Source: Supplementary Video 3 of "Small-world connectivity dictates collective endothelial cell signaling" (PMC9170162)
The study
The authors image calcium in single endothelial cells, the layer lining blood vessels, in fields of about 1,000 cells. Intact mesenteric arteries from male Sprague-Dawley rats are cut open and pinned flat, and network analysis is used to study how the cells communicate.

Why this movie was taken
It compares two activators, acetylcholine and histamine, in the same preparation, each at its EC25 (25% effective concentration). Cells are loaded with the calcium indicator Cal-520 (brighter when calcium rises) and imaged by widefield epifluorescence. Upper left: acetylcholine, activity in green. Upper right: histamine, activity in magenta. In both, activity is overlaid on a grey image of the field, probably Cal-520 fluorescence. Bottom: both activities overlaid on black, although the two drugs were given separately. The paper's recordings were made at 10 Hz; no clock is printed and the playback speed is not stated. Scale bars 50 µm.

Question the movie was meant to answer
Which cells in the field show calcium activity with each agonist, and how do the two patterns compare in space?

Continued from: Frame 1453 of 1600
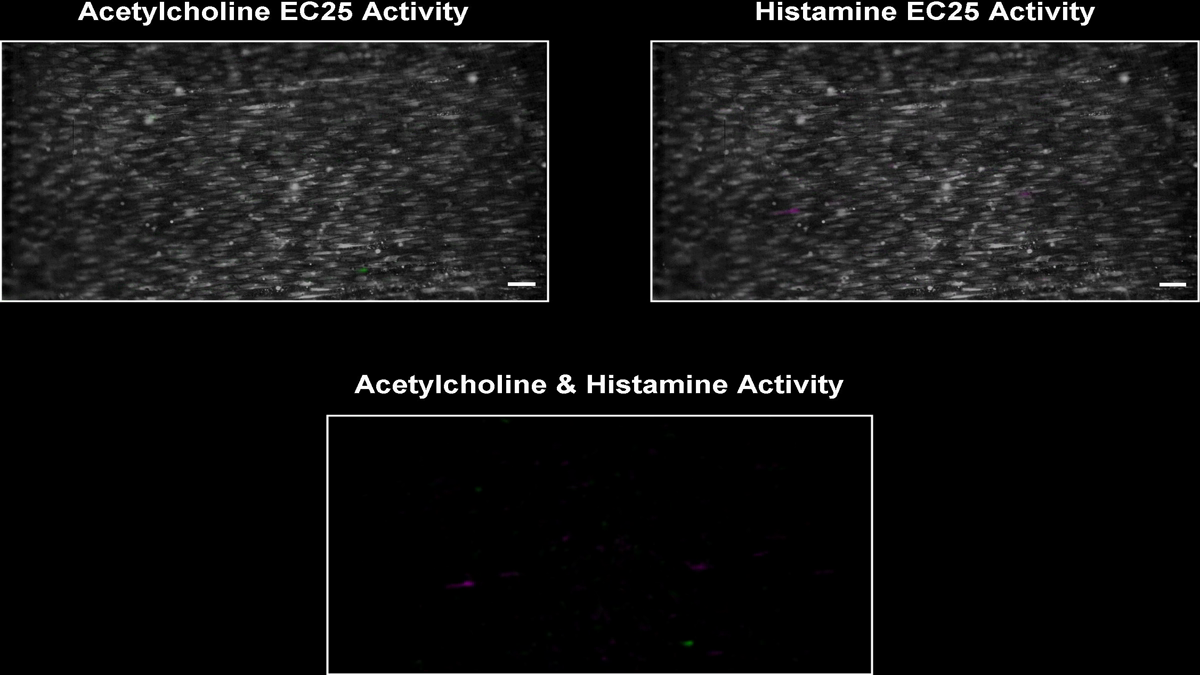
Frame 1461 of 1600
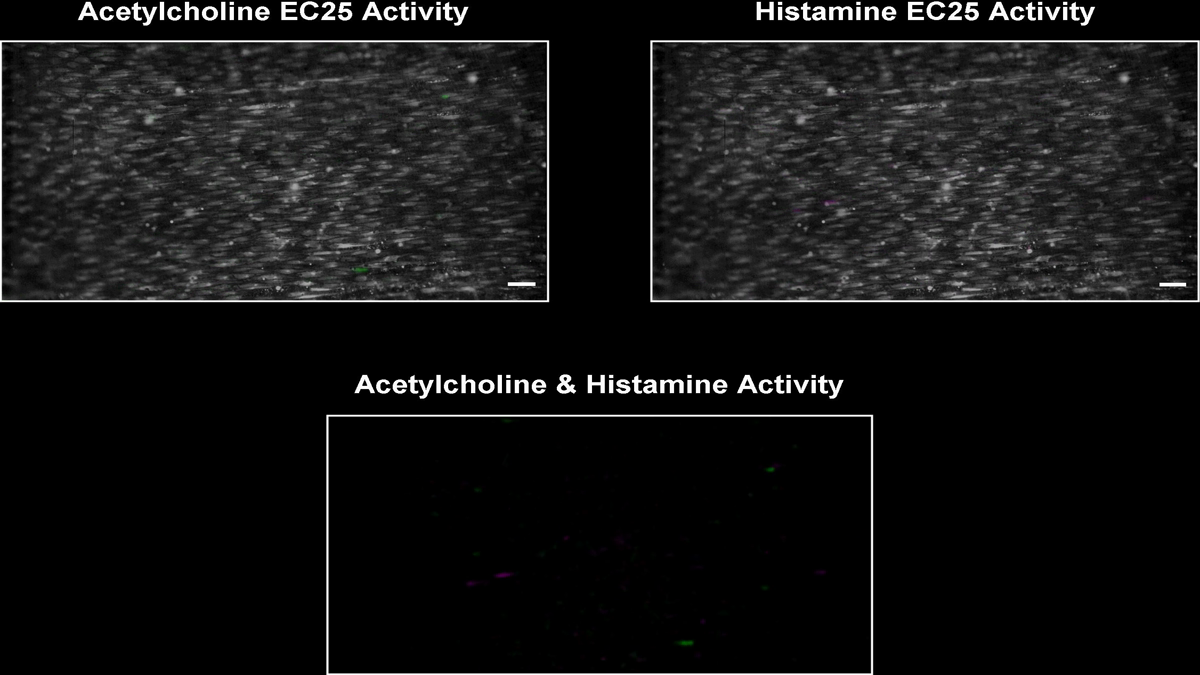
Histamine activity passes between two left-hand cells lying nearly end to end, adding a hint of local coupling without proving it. The first cell's Cal-520 streak condenses to a short centre and then fades to a remnant, while the signal about 65 µm further along the vessel axis strengthens from faint to the brightest in its recording. A signal passed from cell to cell could produce this order, but the second cell was already weakly active while the first was bright, so staggered independent pulses fit as well. The right-hand histamine cell fades over the same interval and another, more than 200 µm away, rises weakly, so any relay is at most local.

Under acetylcholine, the lower-right cell lengthens from a compact spot into a streak, the reverse of the usual condensation. Calcium has probably spread from a first release site along the cell. A distant upper-right cell also rises, with quiet sheet between them. The brighter responders to each drug remain at separate sites.

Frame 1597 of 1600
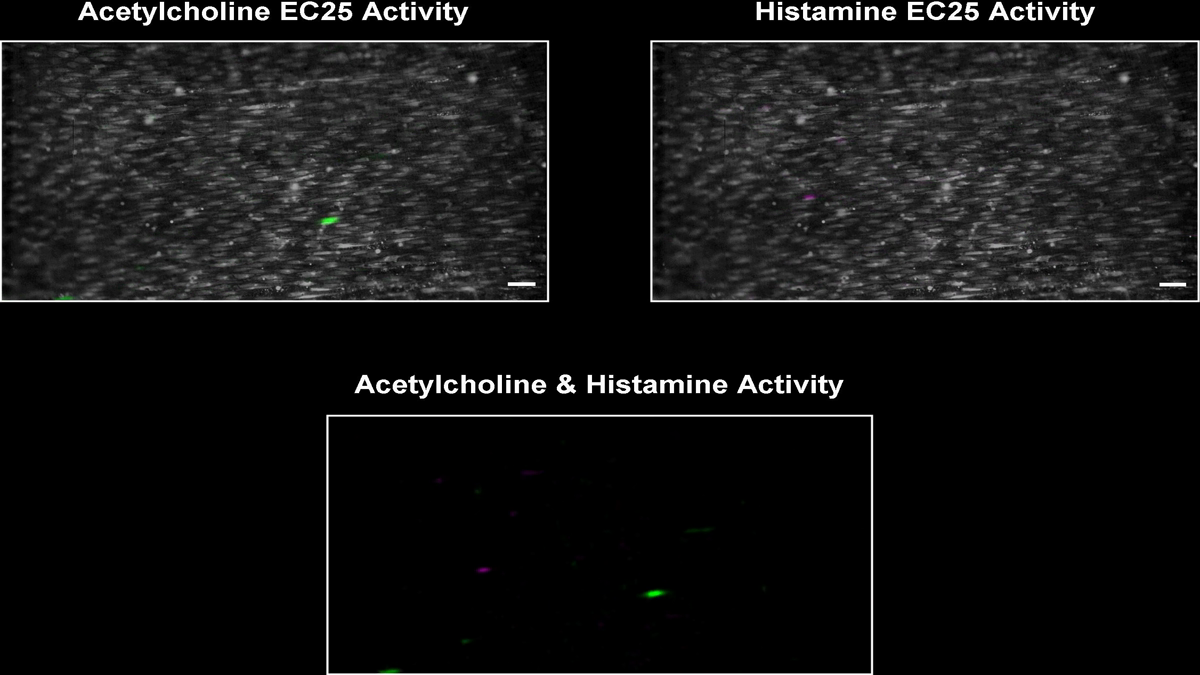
Both responses wind down almost to silence and then restart, so the sheet is still cycling as the movie ends. Histamine's second left-hand cell surges to a strong pulse and fades, with no bright neighbour following. A cell roughly 40 µm away along the vessel axis fires only after the lull, probably too late for a direct relay. Meanwhile acetylcholine activity passes through weaker upper, mid-field and lower-left cells before fading.

About five scattered histamine cells then rise at similar times, with one acetylcholine responder among them but not overlapping. Most fade quickly, while the left-hand streak condenses to a compact spot. Under acetylcholine, a faint mid-field spot builds into an intense pulse as a distant lower-edge cell rises.

Over the whole movie, each drug activates well over a hundred sites, a few at a time, and the two sets interlace. Most sites are used by one drug only, but roughly a quarter are used by both, about twice what chance placement would give. Receptor abundance or IP3 sensitivity probably sets the drug-specific part, while the shared sites may be cells that are easily excited by either drug. Local coupling remains possible, but no sheet-wide wave was seen.

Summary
The endothelium is a sheet of flow-aligned cells. Acetylcholine and histamine, in other work mainly via M3 and H1 receptors, drive IP3-mediated calcium release. Early on, isolated cells pulse, one histamine cell repeatedly, possibly spontaneously. From about frame 340 both recordings become several times more active and stay so, which probably marks the drugs taking effect, though their arrival is not marked. Single cells or small groups then fire in turn. Histamine recruits over a dozen scattered cells around 625 to 640; both recordings are nearly silent near 930, restart by 997, then cycle through lulls that no longer coincide, to the end at 1597. Pulses last about 20 frames, rise and fall symmetrically and vanish, as the rising phase of a calcium transient would; in the study's fluorescence recordings calcium falls more slowly, so fading here does not show clearance. Some sites fire up to five times, which fits store refilling and IP3-receptor recovery. Close neighbours sometimes fire in sequence (665, 689), but no wave crosses the sheet. Frame numbers cannot be converted reliably to seconds.

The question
Largely answered for this field. Each agonist activates a sparse, changing set of cells: about 125 distinct sites for acetylcholine and 135 for histamine among roughly 1,000 cells. At any instant the bright responders rarely overlap. Accumulated over the movie, most sites belong to one drug, but about a quarter are used by both, roughly twice the number expected by chance. The shared sites include some of the strongest: the lower mid-field cell (acetylcholine near 590, histamine at 865), the lower right site (811, 837) and the lower-edge cell (histamine near 800, acetylcholine near 1426). The movie's closing image, an accumulated activity map, shows the same: mostly separate, closely interlaced sites with a minority in common. The territories are not identical either, since acetylcholine's responses lie more often in the lower half of the field (63%) than histamine's (43%). Cell borders are not resolved, so a shared site may be adjoining cells, and one preparation cannot show how general the proportions are.

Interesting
1. The shared sites exceed chance, and some cells fire many times: one histamine cell near the upper edge pulses at 25, 142, 304, 418 and 625, and one acetylcholine cell at 427, 604, 703, 838 and 1243. Some cells may be easily excited by any Gq agonist, or spontaneously active, on top of drug-specific groups. Moderately sure of the pattern; test with segmented single-cell traces, a drug-free recording, and the same drug given twice.

2. Some rises travel along the vessel axis for 50 to 70 µm (acetylcholine 445 to 478; two histamine signals 697 to 730), and many streaks narrow modestly to a short centre before ending. This could be a calcium wave that crosses one cell, sometimes enters the next, and reaches the thick nuclear region last. Sure of the movement, unsure whether a border is crossed; test with a membrane or nuclear marker and raw fluorescence.

3. Adjoining signals peak in sequence (665, 689, 1461) without onward spread, yet in the study's own recording, releasing caged IP3 in a patch of cells sends a wave across the field. The sheet can therefore relay, and EC25 stimulation may simply be too weak to start it. Gap junctions need not be the route: recent work in intact resistance arteries found that such waves do not depend on them and proposed receptor activation in the neighbour (PMC12243451). Low confidence that these pairs are coupled; test pair timing against shuffled data, and with a phospholipase C blocker.

4. Acetylcholine and histamine responders differ in where they are dense, and neighbours within about 60 µm are only slightly more often of the same drug type than chance (55% against 50%). Earlier work found that cells of like acetylcholine sensitivity cluster (PMC4836367). Weak evidence here; test across many fields and vessels.

